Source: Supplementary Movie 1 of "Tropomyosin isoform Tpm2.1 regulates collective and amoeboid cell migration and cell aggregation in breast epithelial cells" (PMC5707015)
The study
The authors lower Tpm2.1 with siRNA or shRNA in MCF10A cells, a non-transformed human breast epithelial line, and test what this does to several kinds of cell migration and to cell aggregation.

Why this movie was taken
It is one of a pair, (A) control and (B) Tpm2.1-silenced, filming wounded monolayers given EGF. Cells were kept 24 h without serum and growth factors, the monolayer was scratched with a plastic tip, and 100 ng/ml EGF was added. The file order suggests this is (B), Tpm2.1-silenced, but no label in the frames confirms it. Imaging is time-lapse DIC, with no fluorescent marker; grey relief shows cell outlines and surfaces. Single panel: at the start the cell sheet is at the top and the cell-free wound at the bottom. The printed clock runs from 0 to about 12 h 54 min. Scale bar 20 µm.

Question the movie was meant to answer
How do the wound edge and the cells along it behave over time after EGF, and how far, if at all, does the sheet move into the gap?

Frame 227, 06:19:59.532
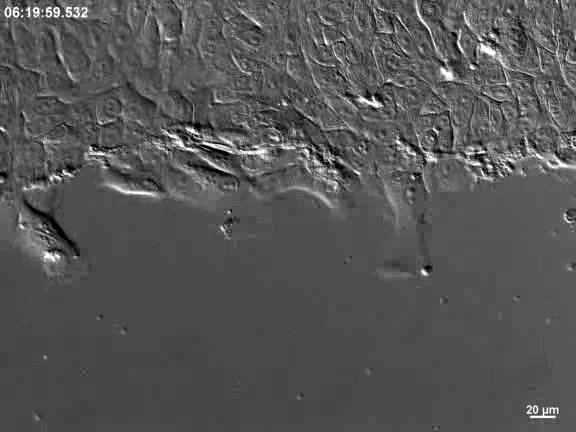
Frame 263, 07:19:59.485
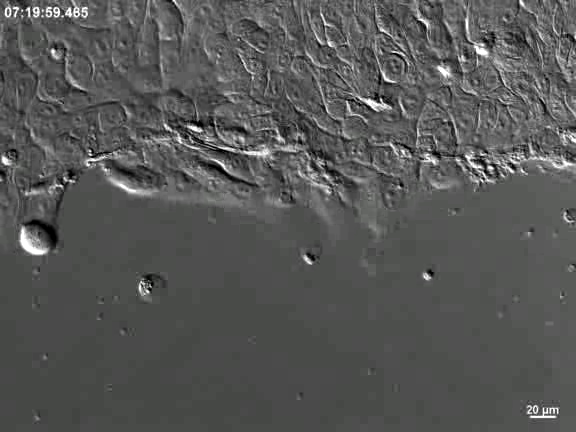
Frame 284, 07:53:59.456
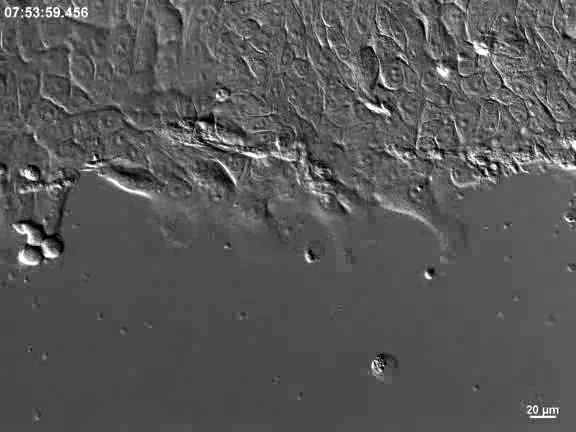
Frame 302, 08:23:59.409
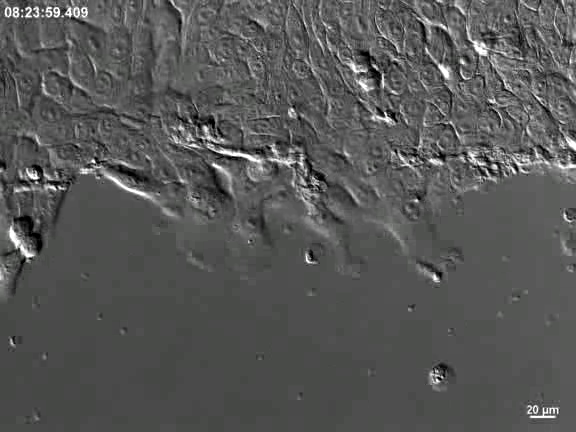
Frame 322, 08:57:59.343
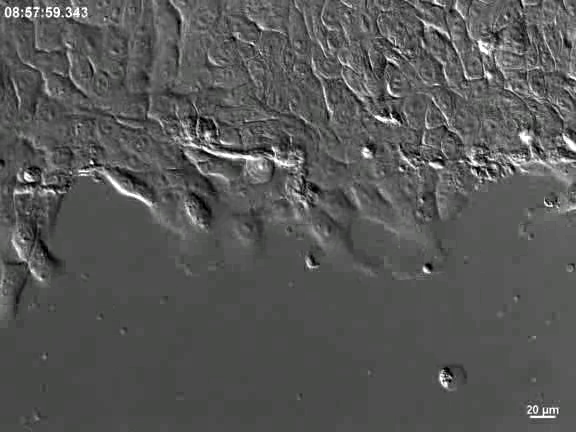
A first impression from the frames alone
A wound leader rounds into an unusually large sphere and splits into at least three bodies, at least one of which respreads. Seen: a spread granular leader becomes one smooth sphere by about 07:00. By 07:44 it is a cluster of at least three rounded bodies, and the outermost then flattens and moves on. Note measurement: the sphere is wider than rounded cells in the sheet (about 29 versus 21-25 µm). Known: tetraploid cells with extra centrosomes can divide multipolarly, while apoptotic fragments do not respread and migrate. Inference: this is a tripolar mitosis of a cell with extra genomes, perhaps after an earlier failed cytokinesis, in a line normally near-diploid. Neither an actomyosin-related cytokinesis defect nor a rare spontaneous event is excluded, and one event cannot link it to Tpm2.1.

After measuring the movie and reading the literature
A wound-edge cell divides into three spreading daughters
One large cell leading a wounded breast-cell sheet rounds up, splits at once into three bodies instead of two, and all three flatten again; such three-way divisions are already documented in this cell line.

The observation holds, for one event. It is 1 of 7 clearly readable cleavages in this movie; the other 6 are two-way, and three further rounded cells were less readable. The paired wound movie gave one clear cleavage, two-way. Nothing here can show nuclei, spindle poles or DNA content.

A spread cell at the left end of the wound margin draws in to one smooth sphere by about 06:50. About 45 minutes later, between frames 272 and 274, it cleaves into three bodies meeting at one point. Two-way divisions viewed the same way were round for roughly 8-25 minutes, judged by eye. The lower-left body flattens first and moves away. The other two briefly share one outline at frames 305-309, then spread with a line between them by 315-330. All three were seen alive for about 90 minutes; after that they mingle with followers. This is stronger than the first reader's 'at least one respreads'.

The simplest reading is a tripolar mitosis. Respreading argues against death, and the single contracting outline argues against two cells rounding together. Three nuclei remain an inference, since an anucleate third piece is not excluded.

The size is real but less telling than claimed. The sphere is about 28 um wide, against a median of about 21.5 um for eight others, but a ninth cell, partly over debris, measured as wide. The sphere is also free of neighbours while the others are squeezed. Extra genomes are plausible; an earlier failed division is not shown, and no second nucleus could be counted beforehand. Pole fracture is a known alternative in this line.

The source paper does not mention it. Figure 2, whose panel H is this experiment, and the supplement PDF were checked, and neither marks a division. That the file is the silenced condition rests on file order.

The nearest known paper makes it ordinary: untreated MCF10A cells divide multipolarly at about 1-2%, mostly into three, and 99.4% of those cells survive. With 7 to 10 divisions watched, the chance of seeing at least one is about 7-18%. What is left as new is only the setting, a wound leader.

A link to Tpm2.1 is untested. Active RhoA raises multipolar division in tetraploid 3T3 cells, and the source authors argue that Tpm2.1 loss acts through Rho-ROCK. That makes a count worth doing with chromatin markers in control, silenced and ROCK-inhibited cells, but one event is no evidence of it.

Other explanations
As to what happened:
1. Two cells rounding together, one then dividing (about 3%): for, large size; against, a single spread outline contracts to one sphere with no inner boundary.
2. Two-way division with a large anucleate piece (about 3%): not excluded without chromatin; against, the third body is cell-sized and spreads with its own boundary.
3. Apoptotic fragmentation (about 1%): against, all three bodies flatten.
4. Pre-existing debris counted as a body (about 1%): a refractile particle touches the cell at 150-241; it is not visible on the smooth sphere at 268-272, and the lobes arise from that sphere. Where the particle went was not tracked.
As to why there were three poles, untested: extra centrosomes after an earlier failed division (about 60%); pole fracture or early centriole separation without extra genomes (about 30%; pole fracture under compression is known in MCF10A; transient multipolar spindles from replication stress, abstract only); other (about 10%). Whether the knockdown raised the chance, by any route: about 20%, untested.

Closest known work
Nearest: PMC13325660 (opened). Spontaneous, mostly tripolar multipolar mitosis in MCF10A at about 1-2%, 99.4% survival of the tripolar cells. Same line, same three-way division, same survival. Left as new: only the setting (a wound leader, EGF, probably Tpm2.1-silenced), n = 1.
PMC3208627 (opened): active RhoA raised multipolar mitosis from 15% to 35% in p53-normal tetraploid 3T3 cells; RhoA or ROCK inhibition lowered it in p53-null tetraploid fibroblasts. Different cells, no tropomyosin.
PMC2289843 (opened): multipolar mitoses in two cancer lines and HEK293, prolonged metaphase.
PMC10936824 (opened): compression fractures spindle poles in MCF10A; its authors presume many of these end as two daughters, unlike here.
PMC6721694, PMC13267767, PMC6687892: openings only, not opened.

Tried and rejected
Fourth daughter: the notch in the upper-left body at 277-286 becomes one rounded body. Lasting fusion of two daughters: apparent at 305-309, boundary visible by 315-330. Two nuclei before rounding: several round spots at 158-236 but no countable nuclei, so the polyploidy idea got no support there. Second three-way division at 203-216 in another wide cell: Y-shaped lines over debris, undecidable and not counted. Automatic area mask gave 34-44 um equivalent diameters by merging halo and neighbours; discarded for line profiles. Daughter volumes could not be summed for the same reason. Following daughter nuclei to the end: not secure.

